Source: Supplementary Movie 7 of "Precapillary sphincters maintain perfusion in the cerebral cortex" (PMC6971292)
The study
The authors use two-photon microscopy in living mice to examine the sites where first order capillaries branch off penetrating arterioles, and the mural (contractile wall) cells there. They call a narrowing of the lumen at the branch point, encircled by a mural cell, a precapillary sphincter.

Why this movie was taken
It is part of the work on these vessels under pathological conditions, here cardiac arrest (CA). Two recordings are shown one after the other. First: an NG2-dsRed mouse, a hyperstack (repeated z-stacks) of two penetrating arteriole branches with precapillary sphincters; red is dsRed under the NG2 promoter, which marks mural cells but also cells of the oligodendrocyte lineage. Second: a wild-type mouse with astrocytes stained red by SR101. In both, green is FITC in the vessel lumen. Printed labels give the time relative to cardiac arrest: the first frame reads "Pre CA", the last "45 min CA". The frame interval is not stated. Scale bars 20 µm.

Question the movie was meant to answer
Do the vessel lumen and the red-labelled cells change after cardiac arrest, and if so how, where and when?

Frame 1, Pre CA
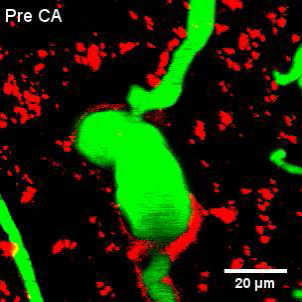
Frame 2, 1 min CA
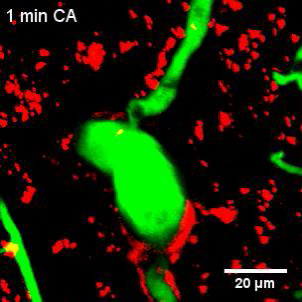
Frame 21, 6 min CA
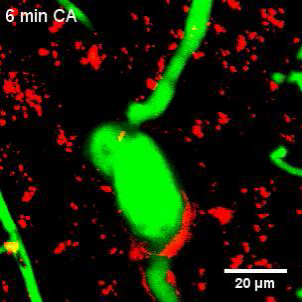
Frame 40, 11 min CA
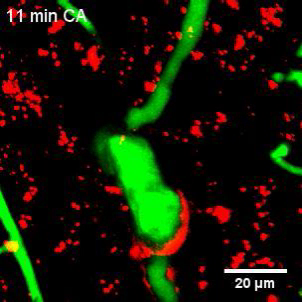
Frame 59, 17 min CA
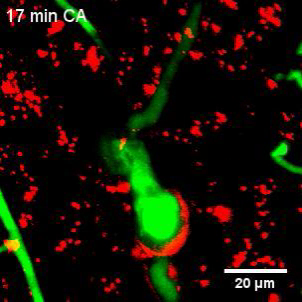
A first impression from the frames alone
A small dsRed spot at the upper mouth becomes an elongated body lying where the neck was. Seen: before arrest a faint dsRed and FITC overlap spot of about 1–2 µm lies over the arteriole edge at the upper mouth. It becomes clearer by 1–4 min and elongates by 12 min. By 29–37 min it is a dsRed-only body several micrometres long, between the bulb and the arteriole remnants. Loss of overlying FITC explains the change from mixed to pure dsRed, but the body also looks larger. The notes do not follow it. Inference: it may be part of the sphincter's mural cell, seen face-on, shortening and bunching at the neck. That would be the only candidate for direct mural-cell behaviour at the upper sphincter.

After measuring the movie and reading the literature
Red wall spot shifts and enlarges as arteriole collapses
In one animal, after the heart stops, a small red spot on a brain arteriole's wall shifts about 6 micrometres inward and looks about four times larger as the vessel collapses; two other red spots on the same wall do likewise, so the movie does not show that the branch-point sphincter cell is contracting.

First, what is missing: there are no raw z-stacks, unmixed channels or second marker, so neither the identity of the spot nor the cause of its change can be tested here. Everything concerns one spot in one animal.

What is seen is sound. A red spot over the arteriole bump beside the upper branch mouth, barely visible before arrest, is 1.5-2.9 µm long at 1-3 minutes, about 3.7 µm at 4 minutes, fluctuates to 11 minutes, then is 4-5 µm at 13-23 minutes and about 6 µm or more from 26 minutes. Its area rises about fourfold (ratio 4.04), and it moves about 6 µm inward. Drift is under half a pixel after the first minutes. Few parenchymal objects grew: 2 of 47 when chosen early, 0 of 39 when chosen late.

'Where the neck was' misleads: the spot began about 6 µm left of the neck, and ended just under the bulb after both had moved.

The first reader's interpretation is not supported. Supplementary Fig. 6a, apparently the same branch, shows the bright dsRed cell to the right of the neck, about 12.6 µm from the spot. A matching patch is in frame 1. I earlier said that it fades; remeasured in a window restricted to low green, it vanishes, returns and weakens again (249, 3, 165, 212, then 28-67 pixels), which suits a change of depth and says nothing firm about that cell. A thin process reaching the spot remains possible.

Nor is the growth unique to the spot. Of 12 early-defined red objects near the vessels, linked frame to frame, 3 grew (the spot and two others on the arteriole's left wall), 2 were unchanged, 3 shrank and 4 were lost. So growth is shown for 2 of 11 others, not for the wall in general.

Several results weaken passive carriage too. The spot moves about half as far as the bump edge by 23 minutes, and their step changes are uncoupled (rho 0.18, p=0.31), although both trend together (0.97). Area follows loss of green (-0.92), yet the core was bright under FITC from the first minute. Red within bright lumen is nearly absent, so some unmasking is likely.

My best reading, about even odds, is displaced arteriole-wall material whose projected area rises by an unresolved mix of folding, unmasking and depth change. The paper reports lumen collapse, not this spot. Rounding of dsRed pericytes in ischaemic retina is already known (PMC6701129). Little new is left.

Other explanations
1. Upper sphincter's own mural cell actively bunching (first reader), about 0.15. For: the spot ends beside the neck; its main size jump (23-26 min) matches the paper's sphincter collapse; dim red joins it after 37 min; its weak coupling to the arteriole edge leaves room for local behaviour. Against: the strong dsRed cell in Supp Fig 6a, apparently this branch, is right of the neck, matching a patch in frame 1 about 12.6 µm from the spot; no process to the neck is resolved. That patch dips and returns, so its fate cannot be used either way. A thin process of that cell reaching the spot is not excluded.

2. Depth change, FITC loss and display processing, without change in the object, about 0.2. For: area tracks loss of green (rho -0.92; differences -0.60); differences also follow control cells (0.48); parenchymal pattern correlation falls to 0.69; frame 42-43 jumps are shared. The right-of-neck patch vanishing and returning suits focus change. Against: parenchymal objects do not grow; the projected spot does move.

3. Perivascular macrophage or autofluorescent granules on the wall, about 0.15. For: compact and bright from 1 min; such debris, brighter in red, is described in old mice by the same laboratory (PMC12634987), and macrophages sit beside sphincter cells in EM (PMC10762554). Against: late green over it is only 20-45; earlier green is confounded by FITC.

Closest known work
Nearest, opened: PMC6701129: in NG2/DsRed retina, pericyte somata protrude and round up from 1 h of ischaemia, quantified in many cells. Same: dsRed-labelled mural cells change shape in ischaemia. Differs: capillary pericytes, retina. Left as new here: one unidentified spot on a cortical arteriole wall within 45 min of cardiac arrest, not shown to be a cell.
PMC8947765 (opened): NG2-DsRed two-photon, post-ischaemic block near pericyte somata, kidney; lumen rather than cell shape.
PMC6971292 (source, opened): lumen collapse at these branches; dsRed not followed.
PMC10762554 (opened): EM; arteriolar mural cells may also send processes round the sphincter; macrophage or fibroblast somata beside sphincter cells. No ischaemia.
PMC12634987 (opened): dsRed sphincters under hypertension; autofluorescent debris in old mice; no cardiac arrest found.
PMC9941497 (abstract only): perivascular space size mirrors arteriole diameter.

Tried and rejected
- Drift (<=0.5 px after the first minutes) and global gain (2 of 47 and 0 of 39 parenchymal objects grew) as sole causes.
- Pure FITC unmasking: core bright under bright green.
- 'Moves in step with the lumen edge': rejected, step changes uncoupled.
- 'Sphincter cell fades': rejected, its signal dips, returns and dips again.
- 'All wall patches grow': rejected, besides the spot only 2 of 11 near-vessel objects were shown to grow.
- Fixed boxes for moving patches: unreliable, replaced by frame-to-frame linking.
- Neck tracking: tile correlation 0.16-0.37 and the neck-row measure breaks down after about frame 69, so spot-to-neck distance is not claimed late.
- Movie 3 as a control: confounded by red fading.

